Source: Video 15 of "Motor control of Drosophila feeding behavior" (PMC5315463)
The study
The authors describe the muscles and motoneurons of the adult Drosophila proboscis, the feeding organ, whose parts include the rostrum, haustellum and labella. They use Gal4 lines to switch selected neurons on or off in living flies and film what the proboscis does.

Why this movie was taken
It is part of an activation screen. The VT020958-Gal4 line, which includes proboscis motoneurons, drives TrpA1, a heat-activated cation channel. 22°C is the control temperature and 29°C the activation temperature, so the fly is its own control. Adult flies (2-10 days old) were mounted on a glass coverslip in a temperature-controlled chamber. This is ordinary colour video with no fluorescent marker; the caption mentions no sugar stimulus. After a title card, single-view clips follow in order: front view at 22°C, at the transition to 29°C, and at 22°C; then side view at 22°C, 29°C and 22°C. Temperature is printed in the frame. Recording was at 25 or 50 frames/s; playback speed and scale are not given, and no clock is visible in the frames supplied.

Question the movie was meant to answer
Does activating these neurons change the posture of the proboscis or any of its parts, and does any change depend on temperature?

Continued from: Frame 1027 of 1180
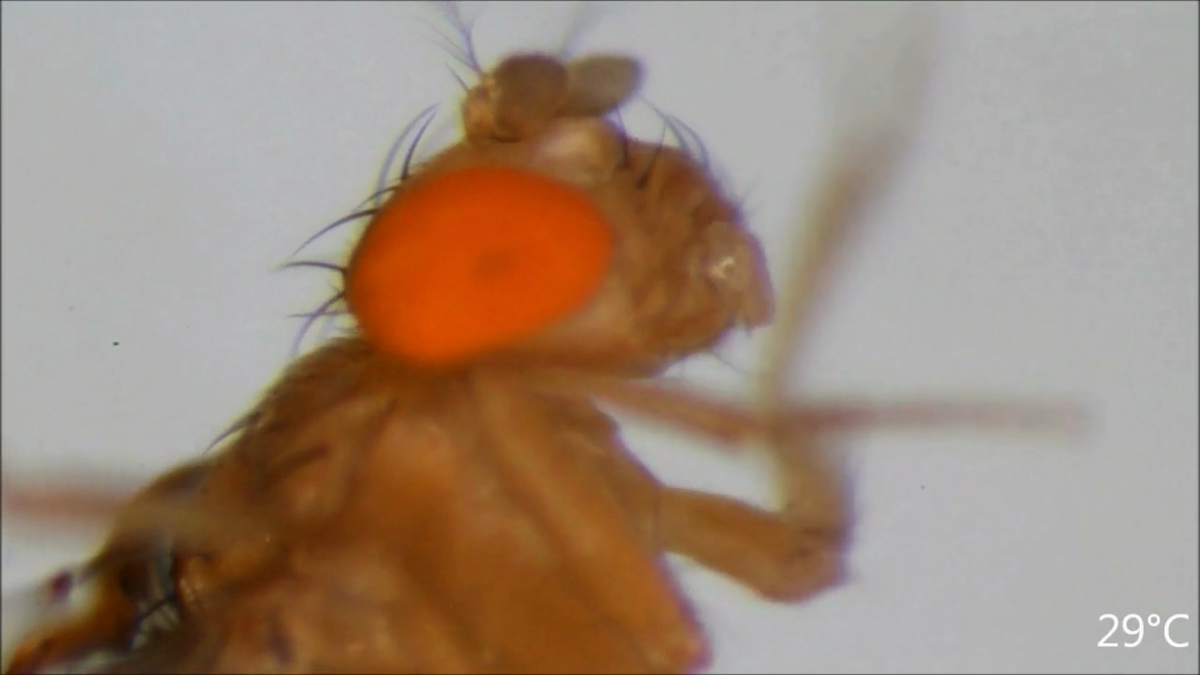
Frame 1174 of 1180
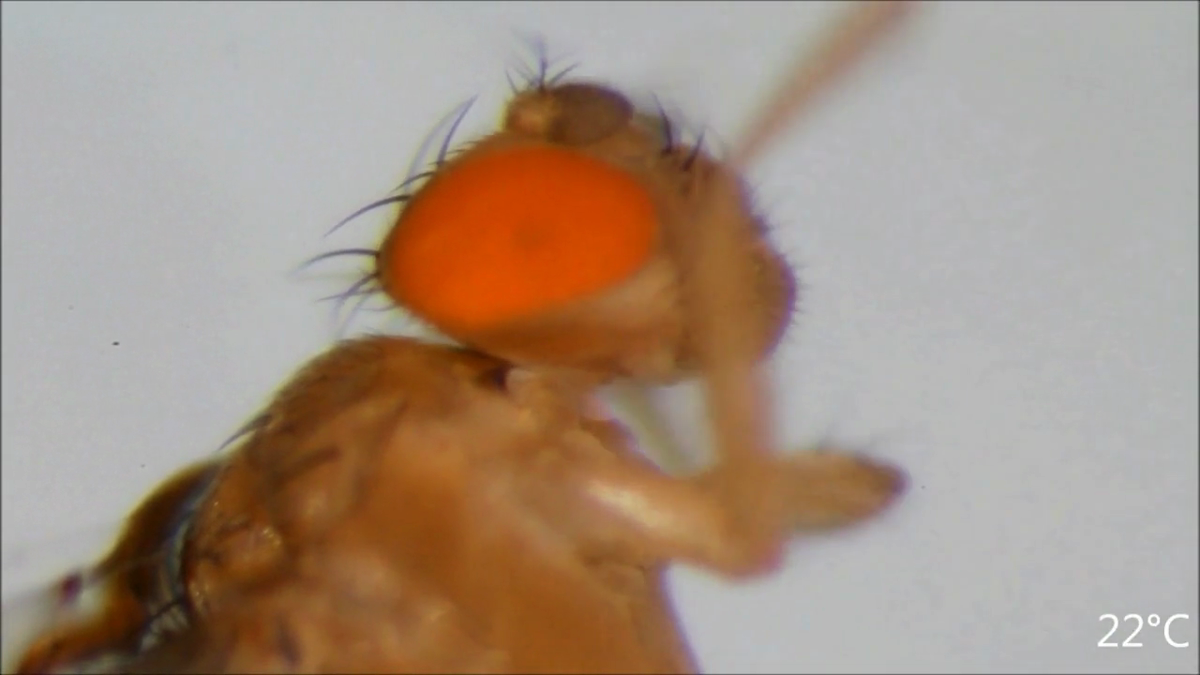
Cooling lets the labella fold back, so the side view confirms that the posture is reversible. At 29°C the pale, glistening tip still projects in the last clear view. At 22°C it is gone, and the front of the mouth region is again a smooth, rounded, bristly lobe, probably the labella's outer surface tucked against the haustellum. The forelegs swing, bend and repeatedly cross the face and eye. Late on, the lobe stands out more from the face, but the head dips by a few degrees and probably turns slightly at the same time, and no pale inner surface appears, so this is not the 29°C posture returning.

Just after the cut the head is pitched within about 2° of its 29°C angle, yet the tip is hidden. Head tilt therefore cannot explain the exposure, and the raised head does not follow temperature. The antennae do drop again relative to the head, so that part of the wider response does.

Together, the views suggest that VT020958 motoneurons extend the labella, probably with some opening of the two lobes, without recruiting the rostrum or haustellum. Muscle 6, muscle 7 or both could produce this. TrpA1 closure probably ends the drive, while elasticity or antagonists refold the joint. The cut hides the speed, and driverless flies at 29°C remain the missing control.

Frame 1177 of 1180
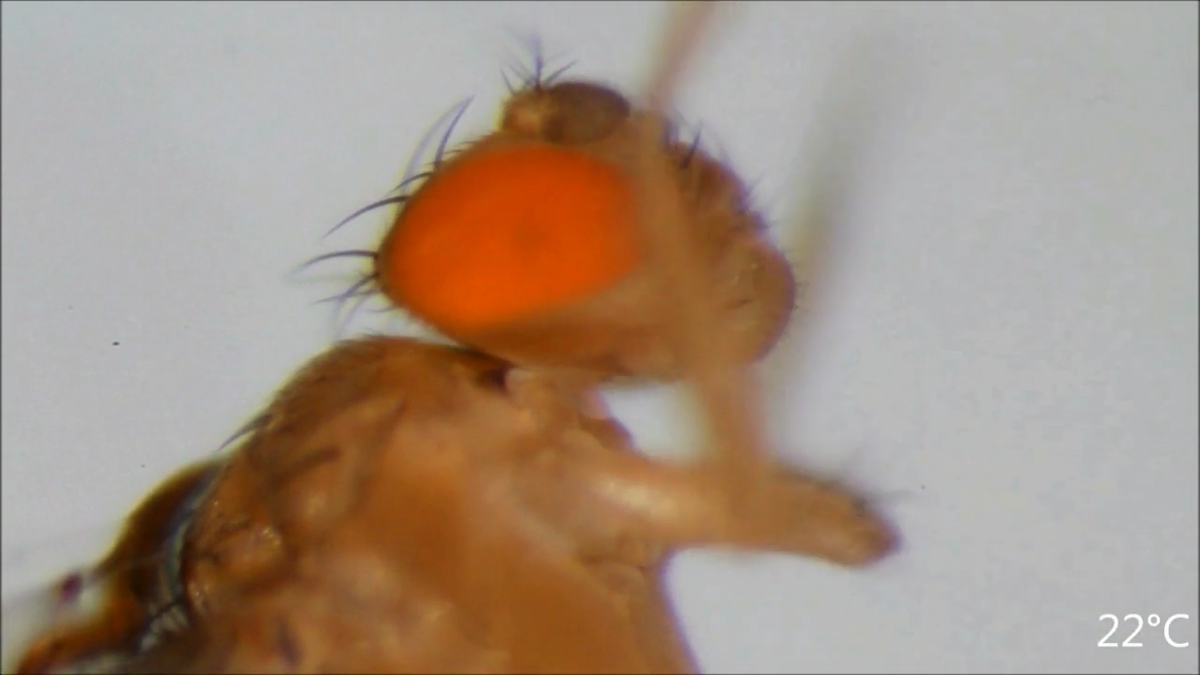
The labella stay folded at 22°C while the forelegs keep working, so this interval adds no proboscis movement. One foreleg sweeps back from the mouthparts across the front of the eye, then swings partly forward again to the eye's front margin. The opposite leg lowers its bent joint, and its outer segment, blurred with speed, swings from under the head to in front of the face. Neck and thorax barely shift, so leg motor circuits are firing without visibly recruiting the neck or proboscis.

The sweep uncovers most of the bristly lobe that the leg had partly hidden. Its outline is rounded and unchanged, with a faint crease behind it, probably a fold between mouthparts, and no glistening inner surface shows. A leg passing so close neither opens nor displaces the tip, which fits little TrpA1 drive to the VT020958 motoneurons and passive or antagonist-held folding. The earlier reading of reversal on cooling stands.

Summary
The fly's proboscis is a chain of joints, each moved by its own muscles and few motoneurons. Heat-opened TrpA1 should make VT020958 neurons fire without taste input. In front view at 22°C (frames 94 to 209), the rostrum, haustellum and labella are stowed. From the first 29°C frames (about 211) the midline distal part is blunter, with a cleft beside it. After the forelegs sweep over it, a pale, glistening tip about one and a half times as wide as the resting taper fills the mouth recess (from about 405 to 647), while the fly grooms its head and then holds still. At 22°C (from 649) the narrow taper is back. In side view, the labella curl back toward the thorax at 22°C (761 to 877), point forward with a glistening surface at 29°C (879 to 1057), and are folded again at 22°C (from 1059). The rostrum and haustellum never swing out. The simplest account is that VT020958 motoneurons hold one or more labellar muscles contracted, and that on cooling their drive falls and antagonists or joint elasticity refold the tip. Forelegs move at both temperatures. Frames carry no clock, and cuts hide the speed of each change.

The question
Yes: warming changes the posture of the labella, swinging them forward and exposing their glistening surface, while the rostrum and haustellum stay largely folded. The change depends on temperature, appearing at 29°C and reversing at 22°C in both views. The side view is clearest (760 against 880, then 1093); the front view agrees (94, 535, 682). Frame 388 cannot help, because the forelegs cover the mouthparts.

The movie answers the behavioural question clearly but the causal one only partly. Other driver lines in the same study give different postures at 29°C, such as full extension with GMR26A01, so heat alone is an unlikely cause, but driverless flies are still missing. The muscle is not visible: activating either the labellar extensor (muscle 6) or the abductor that opens the lobes (muscle 7) extends the labella (PMC7316511), and the broad, two-halved tip suggests some opening here. Reversal with nearly the same head pitch (1057 against 1059) argues against head tilt.

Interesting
1. The antennae stand erect at 29°C and drop on cooling, and in side view they do so relative to the head itself. Three other driver lines keep theirs down in side view at 29°C, so VT020958 probably includes antennal motoneurons or neurons upstream of them, though a response to heat is not excluded. I am confident of the movement, less so of its cause. Test driverless flies at 29°C, map the line's expression, and activate it with light at constant temperature.

2. The labella extend without the rostrum or haustellum following. Forcing one proboscis joint often moves others as a side effect (PMC7316511), so the distal joint may be unusually independent, although feeding normally recruits them together. I am fairly sure of the separation here. Activate muscle 6 and muscle 7 motoneurons singly while imaging calcium in rostrum and haustellum muscles.

3. The forward posture persists with no visible rhythm or fatigue, even through vigorous head grooming. The labellar muscles may sustain tonic contraction, or the joint may stay put once moved; my confidence is moderate, because legs hide some views. Record muscle activity during prolonged activation, then silence the neurons abruptly: prompt refolding would favour continuous pull.

